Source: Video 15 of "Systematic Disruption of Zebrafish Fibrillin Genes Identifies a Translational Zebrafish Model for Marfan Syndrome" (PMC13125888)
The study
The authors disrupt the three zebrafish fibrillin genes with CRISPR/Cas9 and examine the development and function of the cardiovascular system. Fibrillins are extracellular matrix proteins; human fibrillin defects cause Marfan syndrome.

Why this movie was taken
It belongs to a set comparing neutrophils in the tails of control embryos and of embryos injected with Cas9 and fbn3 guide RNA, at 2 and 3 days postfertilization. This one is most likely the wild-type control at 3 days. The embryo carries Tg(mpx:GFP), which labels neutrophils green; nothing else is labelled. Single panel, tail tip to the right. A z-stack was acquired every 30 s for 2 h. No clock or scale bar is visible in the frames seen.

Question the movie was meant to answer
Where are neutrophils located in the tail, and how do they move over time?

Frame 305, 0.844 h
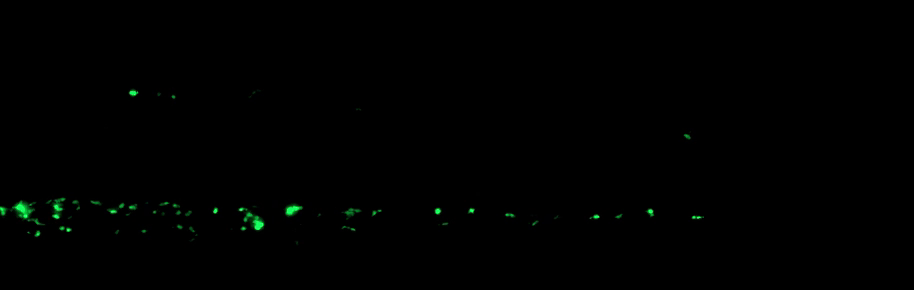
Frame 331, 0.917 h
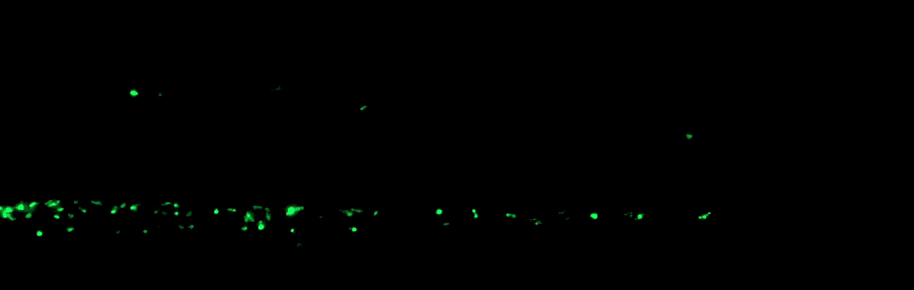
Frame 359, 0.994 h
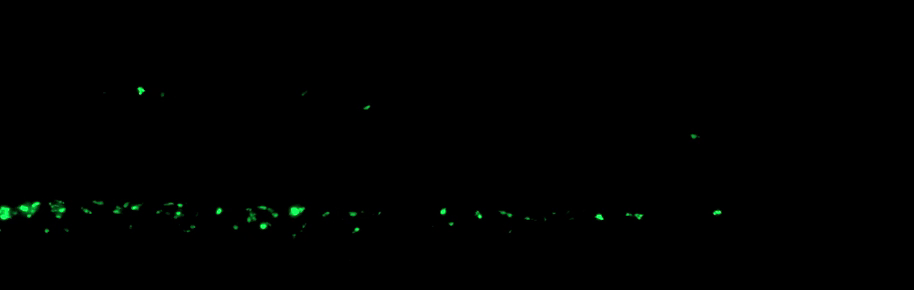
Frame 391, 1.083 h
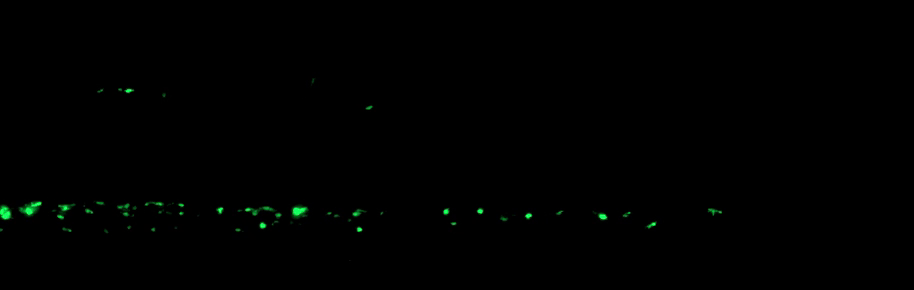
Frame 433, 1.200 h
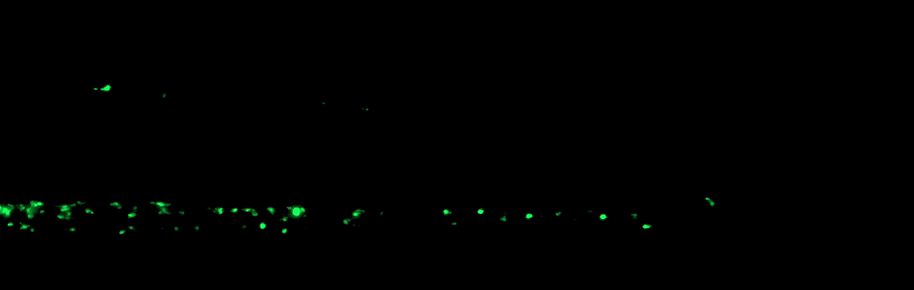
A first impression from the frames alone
A neutrophil arrives, stops, and later leaves and regains the same place. Seen: a neutrophil appears faintly at about 0.80 h, is bright and compact by 0.844 h, edges tailward until about 0.97 h, then keeps an almost fixed distance from its stationary round neighbour for about 45 minutes. At about 1.77-1.88 h it dims and signal lies slightly tailward. By 1.94 h a bright compact body is back at the former distance from the neighbour. Inference: it switched from crawling to arrest, then thinned or made a short excursion and regained a preferred site. Two stationary cells side by side suggest discrete holding sites, for instance at a vessel wall, stromal cell or matrix pocket. My notes described only one stationary cell here and missed this one. A different cell could have filled the place, and depth change could mimic the departure.

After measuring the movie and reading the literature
A resting neutrophil twice leaves and regains one spot
In the blood-forming tissue of a zebrafish tail, one white blood cell settled at a spot, stretched out of it and came back twice within about an hour, each time to within about one pixel of where it had been.

What cannot be tested comes first: only neutrophils are labelled and only projections are available, so whether a structure marks the spot is unknown, and 'same cell' rests on continuity. No random-walk null was run.

A neutrophil in the tail's blood-forming tissue settles beside a round neighbour that hardly moves for two hours. The first reader's description holds for this one cell, and there is a second departure it missed. Measured from the neighbour, the newcomer rests at (33.7, -0.7) px, frames 299-319. Its body then slides about 4 px down and slightly tailward as a dumbbell, one lobe staying on the spot, and is back at (34.2, -0.5) by 379. After about 45 minutes it puts out a thin tailward process, the body empties into it, and by 655 it lies 9 px away with the old spot dark (3.7 v 155-179). A dot reappears at the old spot at 675, the two join by 687, and from 695 the cell is round again at (34.15, -0.06). So 2 of 2 excursions ended in return, within about 1 px.

Drift is excluded for the second excursion by a third fixed object. For the first there is only one reference and the tissue shifted about 5 px, though the vertical move and dumbbell stand. The cell lost 39% of its light in the second excursion, so thinning or tilt in depth probably contributed. Replacement by another neutrophil is unlikely: none enters and the displaced body vanishes.

Is the place special? Rests restart within 1.5 px of vacated spots in 16 of 161, 24 of 211, 5 of 97 and 23 of 358 cases (main, mmc12, mmc13, mmc15), five to seven times the shifted-point control. Under strict vacancy the counts are 9 of 106, 4 of 105, 0 of 44 and 5 of 197. Against a site: mmc13 gives none, density is also raised at 1-3 px in two movies, and by eye only about 3 of the 9 main events look like one cell shuttling. The earlier neutrophil near the spot sat 2-4 px off. A cell that stretches one body length and never lets go would look much the same, so the 'holding site' is about even odds.

The source paper reports location, number and patrolling only. Nearest in print are reused vessel-wall hotspots in inflamed mice. What is left as new is one resting zebrafish neutrophil regaining its own spot; the search was short and the key retention paper was closed. I rate it a small new case of known stop-and-go and preferred-site behaviour.

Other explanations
1. Ordinary short-range motility or incomplete detachment, no special site: for - excursion 1 never emptied the spot, excursions are about one cell diameter, density is raised at 1-3 px in two movies; against - spot dark (3.7) in excursion 2, two returns to one coordinate. ~40%, the main rival.
2. Different cell fills the place: against - no other body enters, spot and displaced body join at 687 and the displaced body vanishes; for - the spot at 675 appears unconnected. ~8%.
3. Depth change or dimming only: against - body moves 9 px sideways, third object fixed; for - total falls 39%, so some thinning or tilt is likely; about 3 of 9 other events may be just this. As sole cause here ~5%.
4. Drift: excluded for excursion 2 (two references); for excursion 1 only one reference, with a ~5 px tissue shift at the time, but the y displacement and dumbbell remain.
5. Projection artefact: could shape the separate spots at 649 and 675, not the displaced position. Minor.
6. Opening in a vessel wall passed both ways: fits the thin neck, untestable here. A sub-case of the holding-place reading, not separately supported.

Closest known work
Nearest opened: PMC6456621, mouse cremaster: neutrophils reuse discrete vessel-wall hotspots and pause >20 min in the wall. Same: preferred sites, long pause, reuse. Differs: many cells leaving one way in inflamed vessels. Left as new: one resting zebrafish neutrophil regaining its own spot twice (n = 1).
PMC7753044 (opened): neutrophils return to the bloodstream in inflamed mouse brain; reversal, no resting place.
PMC12889812 (opened): zebrafish neutrophils in a confining epithelial maze; no return to a spot in the passages read.
PMC10427629 (opened): caudal-tissue neutrophils migrate less than rostral ones at steady state.
PMC8453019 (opened): random migration measured in the head of uninjured larvae.
PMC3199325 (tried, not in the open collection): Rac2 in motility and retention in zebrafish hematopoietic tissue; contents not checked.
PMC6684839, PMC4649139 (search openings only): CXCL12/CXCR4 retention at inflammatory sites; stem-cell niche defined as where cells stop.

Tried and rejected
Cross-correlation drift underestimated the tracked neighbour's motion in main (x 16 v 23 px), so the neighbour was used there; the weaker correction had to serve the other movies. The shifted-point control ignores local motility, so a radial density with raw-intensity vacancy was added; this removed the effect in mmc13 and raised the 1-3 px bins in mmc12 and mmc15. Montages cover main and mmc15 only. The first crops showed other cells. Control v crispant rates were not compared: one embryo per condition. A random-walk null and z-stack check were not done.

